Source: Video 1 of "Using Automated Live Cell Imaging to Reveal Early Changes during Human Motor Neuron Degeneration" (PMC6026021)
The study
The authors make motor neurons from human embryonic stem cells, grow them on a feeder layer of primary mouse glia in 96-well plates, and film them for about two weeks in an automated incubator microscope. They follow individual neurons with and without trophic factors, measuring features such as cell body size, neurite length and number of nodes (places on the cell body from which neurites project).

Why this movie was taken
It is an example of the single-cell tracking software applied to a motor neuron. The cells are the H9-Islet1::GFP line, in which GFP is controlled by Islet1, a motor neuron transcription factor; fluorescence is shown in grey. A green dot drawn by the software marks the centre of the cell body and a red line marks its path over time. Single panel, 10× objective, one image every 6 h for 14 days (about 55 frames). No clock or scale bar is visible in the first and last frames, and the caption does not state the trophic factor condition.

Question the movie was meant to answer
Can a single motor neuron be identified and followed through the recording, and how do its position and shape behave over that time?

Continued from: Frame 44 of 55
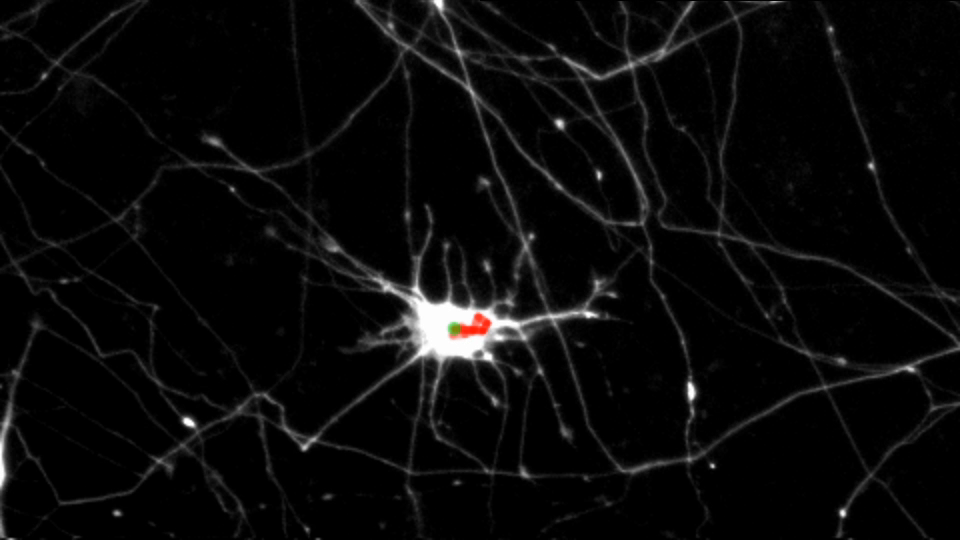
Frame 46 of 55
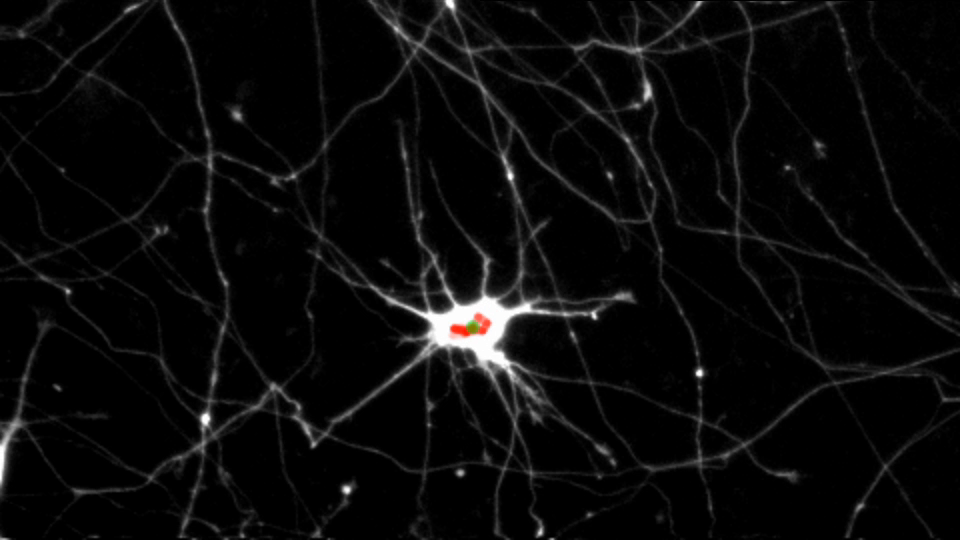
The motor neuron has pulled in its spread flank and pushed growth out on the opposite side, so the widening I noted last time was reversible. In the first 6 h the fringed margin partly withdrew and the soma shifted back by about a fifth of its width, with little field drift, as a thick lower-right stem emerged; the cell body was still as large. Only in the next 6 h did its outline shrink, by about 15-20%, as that stem divided into several long branches, some with frilled tips. Simultaneous outgrowth fits redistributed membrane and cytoplasm better than degenerative shrinkage.

The knobbed upper stalks gave way to long, thin neurites by 12 h, so most such tips were probably paused or rebuilding growth cones. The right-hand shaft straightened and thickened, then thinned beside a second process. The lower-left contact still holds.

An outside neurite advanced about three soma widths in 6 h behind a branching growth cone, then crossed the rest of the field. One neighbour's large bead shrank while its shaft stayed continuous, arguing against fragmentation there.

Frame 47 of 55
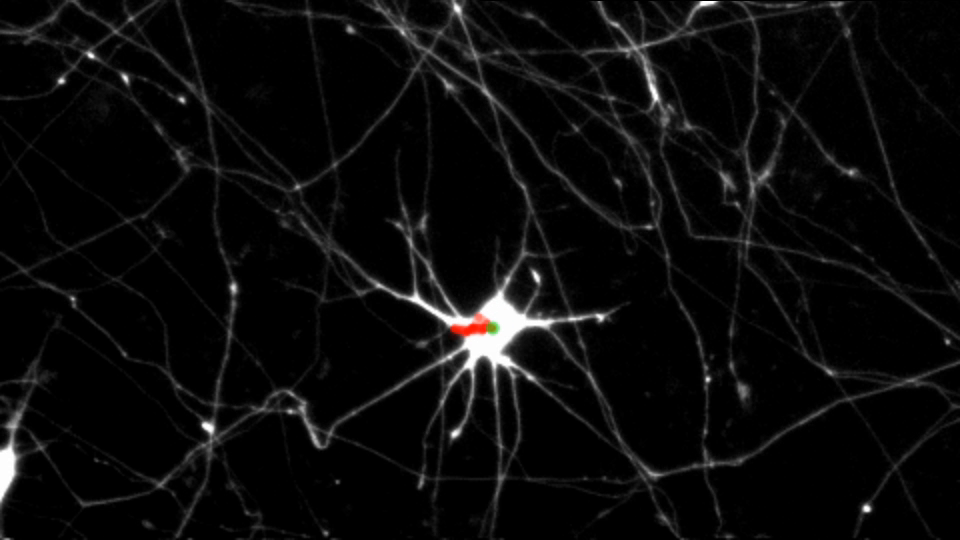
The motor neuron is moving its cell body again, leaving its trailing side behind as neurite. In 6 h the soma shifted about a fifth of its width toward the right-hand neurite, beyond field drift, and became diamond-shaped. Its left flank narrowed into a thick stem, and an upper branch that had left near the soma now forks from that stem. Probably traction from the right and the lower-right pulled the soma while attached neurites on the left were drawn out. The lower-left neurite also looks longer, still joined to the bundle, which fits towed growth.

The frilled lower-right stem has been absorbed. Several separate, mostly long neurites now fan from that side, one running straight to the lower bundle; another has a knobbed tip, perhaps a paused growth cone. GFP and soma remain strong, arguing against dying back.

Outside, one descending neurite gained roughly two soma widths behind a swollen tip. A distant process shows several beads, either varicosities or early dystrophy.

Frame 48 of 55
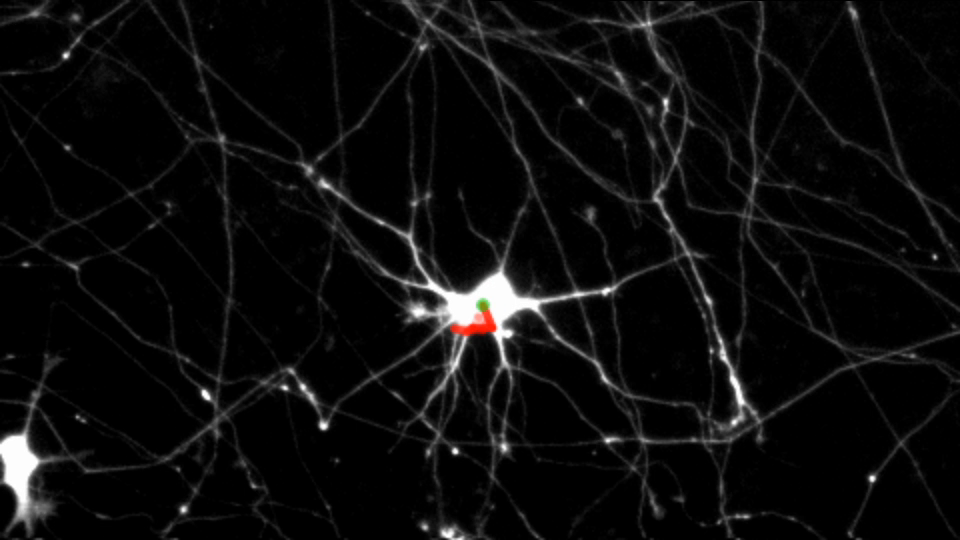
The motor neuron has not followed through on its move to the right. Within 6 h its soma broadened into the thick stem on its left, where a fringed sprout now sits, so its centre fell back about a fifth of its width relative to the field; the upward step is drift. The translocation I inferred was therefore reversible, probably because traction shifted between sides.

The arbor keeps changing. The right-hand neurite grew about one soma width past its swollen tip and now crosses an outside neurite, again leaving the swelling behind on the shaft. The upper-left branch thickened up to the network junction, and the lower-right curved one thickened too. Below, the fan of separate neurites became two branching stems, and the straight one is gone. The lower-left contact holds but looks thinner.

Outside, a descending neurite ran roughly five soma widths to the lower bundle, ending in a broad, probable growth cone. It followed an existing thin process, so that process probably served as an adhesive track.

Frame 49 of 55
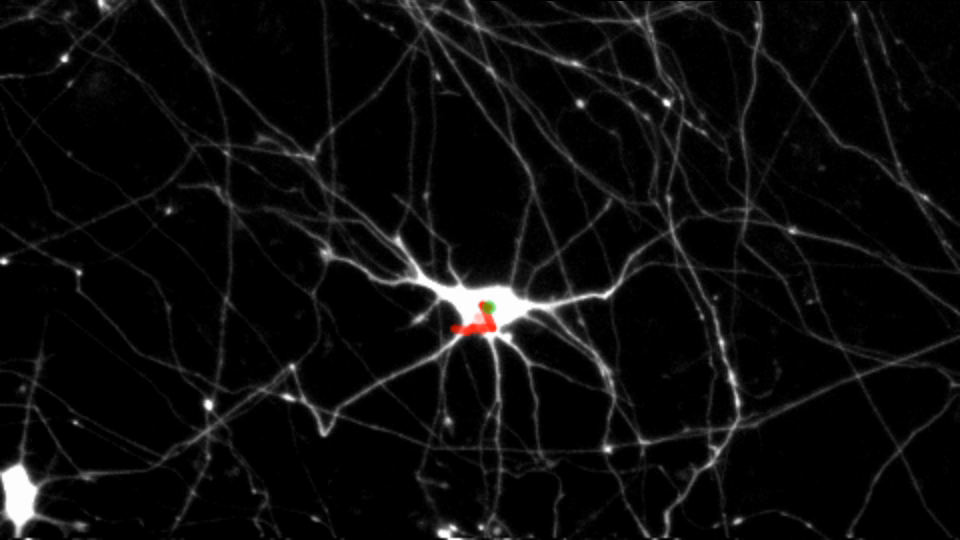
The motor neuron is drawing its soma out along its main neurites while moving almost nowhere, as expected if pull from left and right is nearly balanced. Within 6 h the soma became smoother and tapered at both ends, and its left fringed sprout shrank. The right-hand neurite thickened past its old swelling, which blended into the shaft, and it now bends up to an outside process, so this time growth and filling coincide. The lower-left neurite also thickened right to the bundle, so the thinning I noted was transient. By contrast, the thick upper-left link to the network thinned beyond a knobbed stalk. Below, branched stems gave way to longer, separate neurites.

The neighbouring neuron's soma moved about half its width beyond drift. Its upper neurite lengthened behind it while the fringed region stayed put, which fits towed growth, and a side process now meets the bundle.

The descending outside neurite crossed the lower bundle and ran about two soma widths farther, so the bundle was not its target.

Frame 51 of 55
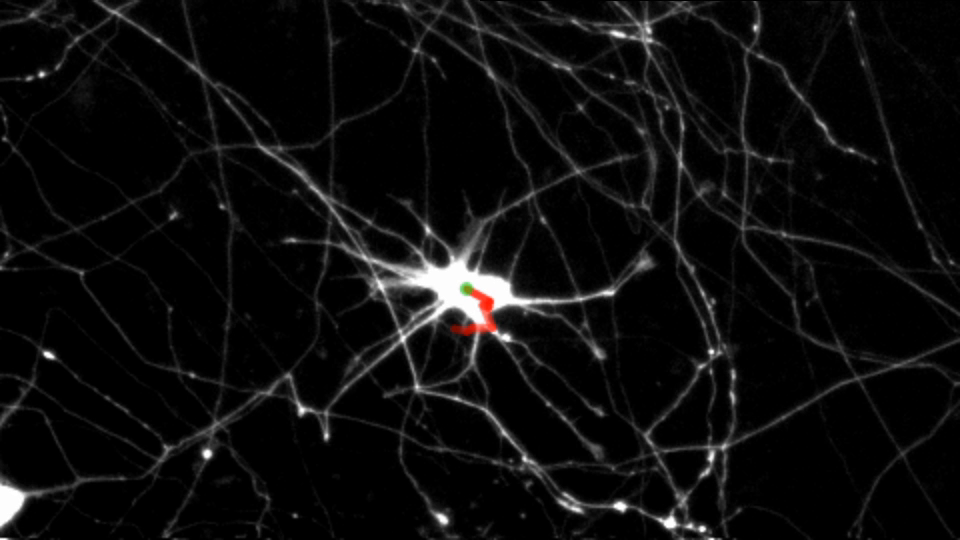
The motor neuron now has an outside neurite growing through its arbor, and by the end its soma is spreading toward that side. Within 6 h a neurite came from the upper-left network past the soma to a bright, probable growth cone; 6 h later it had reached the lower bundle. It now bends sharply where a lower process of this cell meets it, as if held there by adhesion under tension. A synapse cannot be inferred.

The soma barely moved at first, then shifted about a third of its width up and left while its right end drew in and a streaked, veil-like fan opened above. Actin-driven spreading with unequal traction would explain this. The right-hand neurite let go of the outside process and ends in a flared tip, so its filling did not secure that contact. Three lower-right processes now stop short of the bundle in similar tips. The lower-left contact holds, joined by a parallel process. The intact soma still argues against degeneration.

The neighbouring soma is leaving the field beyond drift, with its side process drawn out straighter behind it.

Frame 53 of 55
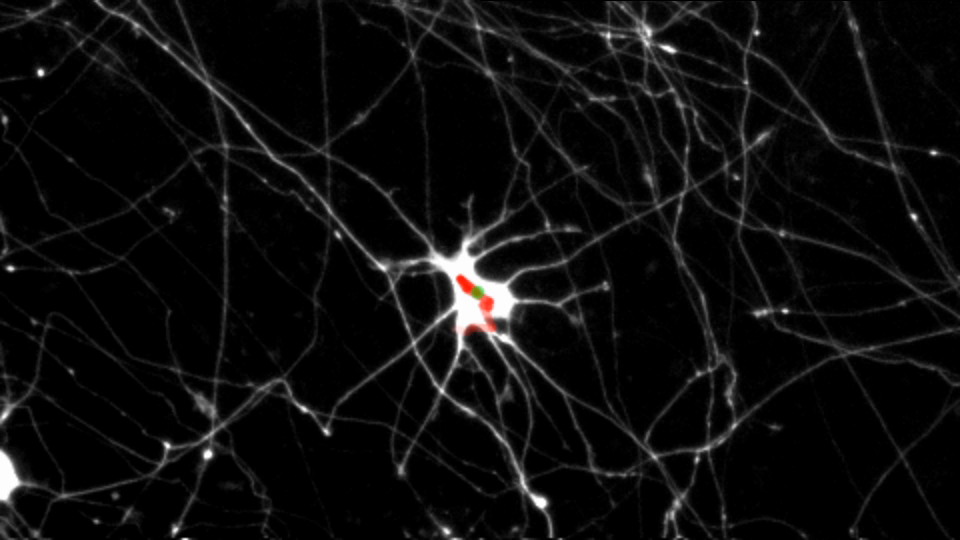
The motor neuron has undone its upward spread and rebuilt much of its arbor on the opposite side. In the first 6 h the fan thickened into a stem with a club-like tip, probably a growth cone, and the soma edged up into it. By 6 h later the fan and left fringe had withdrawn, the soma had fallen back about a quarter of its width, and half a dozen processes descended from its lower side. Probably actin-rich veils collapsed and pull shifted again. The right-hand neurite became thinner and shorter, while curved processes grew above it.

The lower process let go of the crossing outside neurite, whose sharp bend then relaxed, supporting my tension reading; in mouse olfactory cultures, such axon-axon contacts are likewise set by adhesion working against tension (PMC5478281). That neurite now kinks instead at the left stem, probably a new adhesive contact. The lower-left contact persists, but its parallel companion is gone.

A straight neurite now runs far to the upper right from beside the soma, though its owner is unclear. Strong GFP and simultaneous regrowth still argue against degeneration.

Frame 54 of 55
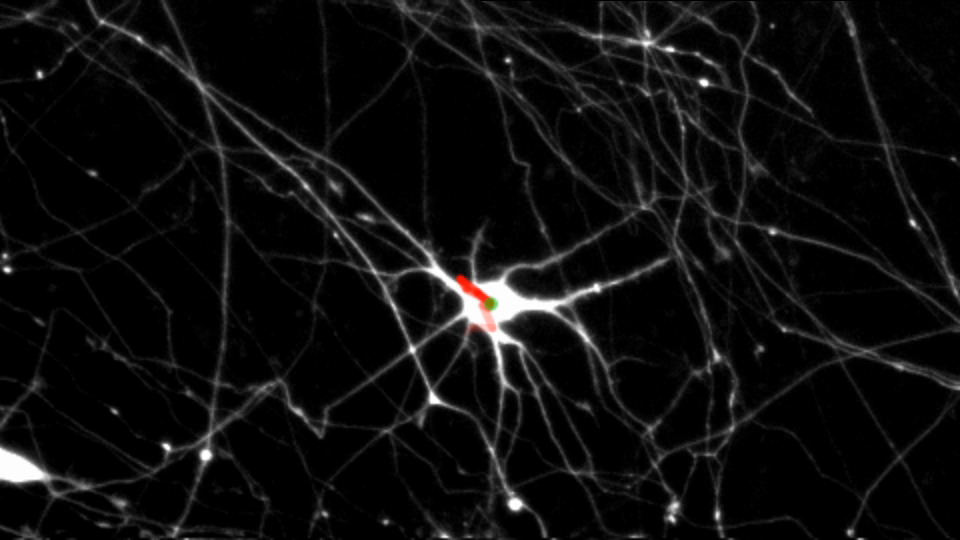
The motor neuron has swung its soma back toward the right by roughly a third of its width in 6 h, with almost no field drift, drawing its upper-left side out into a taper. The right flank now merges into a broad stem, which fits traction shifting to that side and cytoplasm entering it. The right-hand neurite thickened and grew over a soma width past its former knobbed tip, again leaving a swelling behind. A thick curved branch runs from the same stem to the lower bundle, while the upper club shrank to a frilled stub.

The straight upper-right neurite does join this soma, so it is probably this cell's; its far portion withdrew to an outside junction.

The crossing neurite's kink at the left stem has relaxed, and it bends sharply where a lower process meets it, further supporting adhesion under tension. The lower-left contact holds.

The neighbouring soma has re-entered as a tapered body, so its departure was reversible. Neither soma shows collapse.

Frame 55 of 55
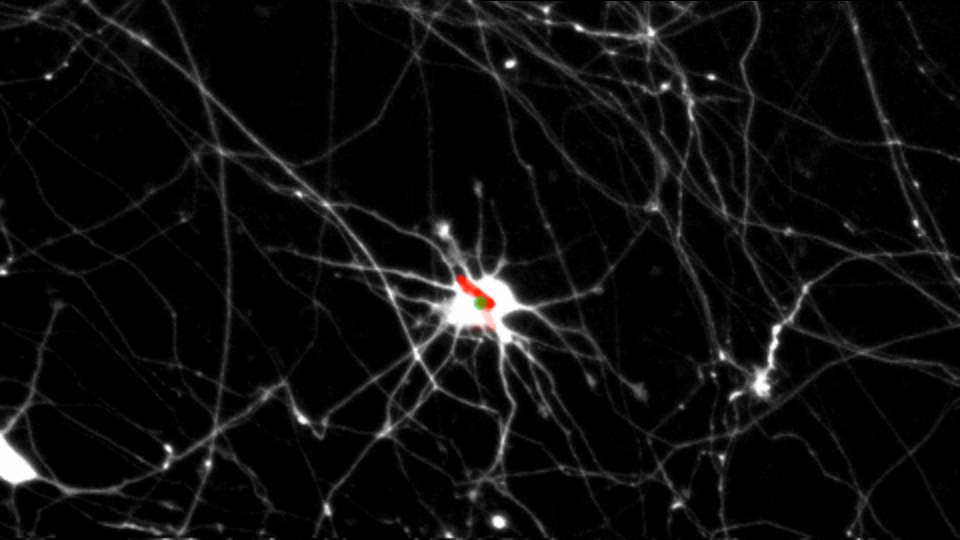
The motor neuron ends the recording by reversing its last move: the soma fell back left by about a third of its width, with little field drift. It rounded up, absorbed most of the thick upper-left taper and opened a veil-like left margin. Traction has probably swung again, with actin-driven spreading there. The broad right-hand stem narrowed, and its neurite now has a knob near the old swelling and only a thin process beyond. The straight upper-right neurite no longer leaves the soma. Many thin processes radiate instead, several with flared tips, and the lower-left contact still holds.

The crossing neurite now turns toward a lower process, and its bright end swelling is gone. A round body nearby may be a shed fragment. An outside neurite entered with a thick, lumpy shaft and irregular tip, either a growth cone or early dystrophy.

The neuron was followed for about 12 days. After early travel it stayed local and kept rebuilding most of its arbor around one long-lived left-hand neurite, with no clear degeneration.

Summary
Human motor neurons on mouse glia extend neurites through actin-driven growth cones, while microtubules normally consolidate the shafts. Islet1::GFP reports reporter expression and fills the cell. No clear neuron occupied the centre at 0 h. The tracked one became visible, dim, at 30 h (frame 6); its peak GFP rose more than threefold over the next 18 h, and it had long opposing neurites by 42 h (frame 8). Over days 2–5.5 (frames 9–23), its soma moved and reversed while neurites repeatedly extended and withdrew, and a provisional axon candidate did not last. One left-hand neurite, anchored to an outside neurite, did last: it is seen in every image from frame 21 to 55, about 8.5 days, and probably dates from about frame 15. Around it the cell built about seven neurites by day 7.25 (frame 30) and a dense, nearly radial arbor by day 9.75 (frame 40), while neighbours' neurites formed a network. From then to 13.5 days (frame 55), it swapped other branches within 6 h intervals, and its soma shifted back and forth by fractions of its width, probably as neurites on different sides changed their pull. The soma outline roughly doubled from frame 30 to 55, partly because GFP brightened, and peaked at frames 44–45. More primary neurites and larger somata also mark maturing human stem-cell-derived motor neurons in other cultures (PMC3388990).

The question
Yes, for most of the recording: one motor neuron can be identified and followed from about frame 6–7 to frame 55, roughly 12 days. Frame 1 shows no clear neuron there; the stepwise brightening favours a cell switching on its reporter, but arrival by migration is not excluded. Identity rests on continuity between 6 h images, helped by the sparse early labelling. The soma travelled roughly three of its early widths by frame 30, then ended within about half a width of that place despite repeated swings. Shape changed constantly, without clear degeneration. Neurites are answered only partly: late crossings make ownership uncertain (frames 53–55), bright somata obscure fine edges, and 6 h sampling misses fast cycles; in mouse cortical neurons, extension and retraction alternate about every 25 min (PMC13538037). One cell with no stated trophic condition cannot show a treatment effect.

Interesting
First, most neurites turned over, but the left-hand one stayed (frames 21–55). It is the best candidate for an axon, although it may owe its survival only to its anchor, and part of it could belong to another cell. Persistence is clear; axon identity is a guess. Live axon-initial-segment labelling, or staining for ankyrin-G and MAP2 at the end, would test it.

Second, neurites grew past swollen tips, leaving swellings on shafts or side branches (frames 40–42, 48, 54). Stalled growth cones may be bypassed by new branches, so a swelling need not mean dystrophy. I am moderately confident; imaging every few minutes with actin and microtubule-tip reporters would show where growth restarts.

Third, an outside neurite bent sharply where this cell's process met it, then relaxed after release (frames 51–53), and the long-lived left contact also became a lasting kink (frames 28–55). This suggests adhesion under tension, as in axon zippering in mouse olfactory cultures (PMC5478281), which could also help swing the soma. I am moderately confident in the tension, less in its effect on the soma. Laser-cutting the left neurite and measuring recoil and soma movement would test both.

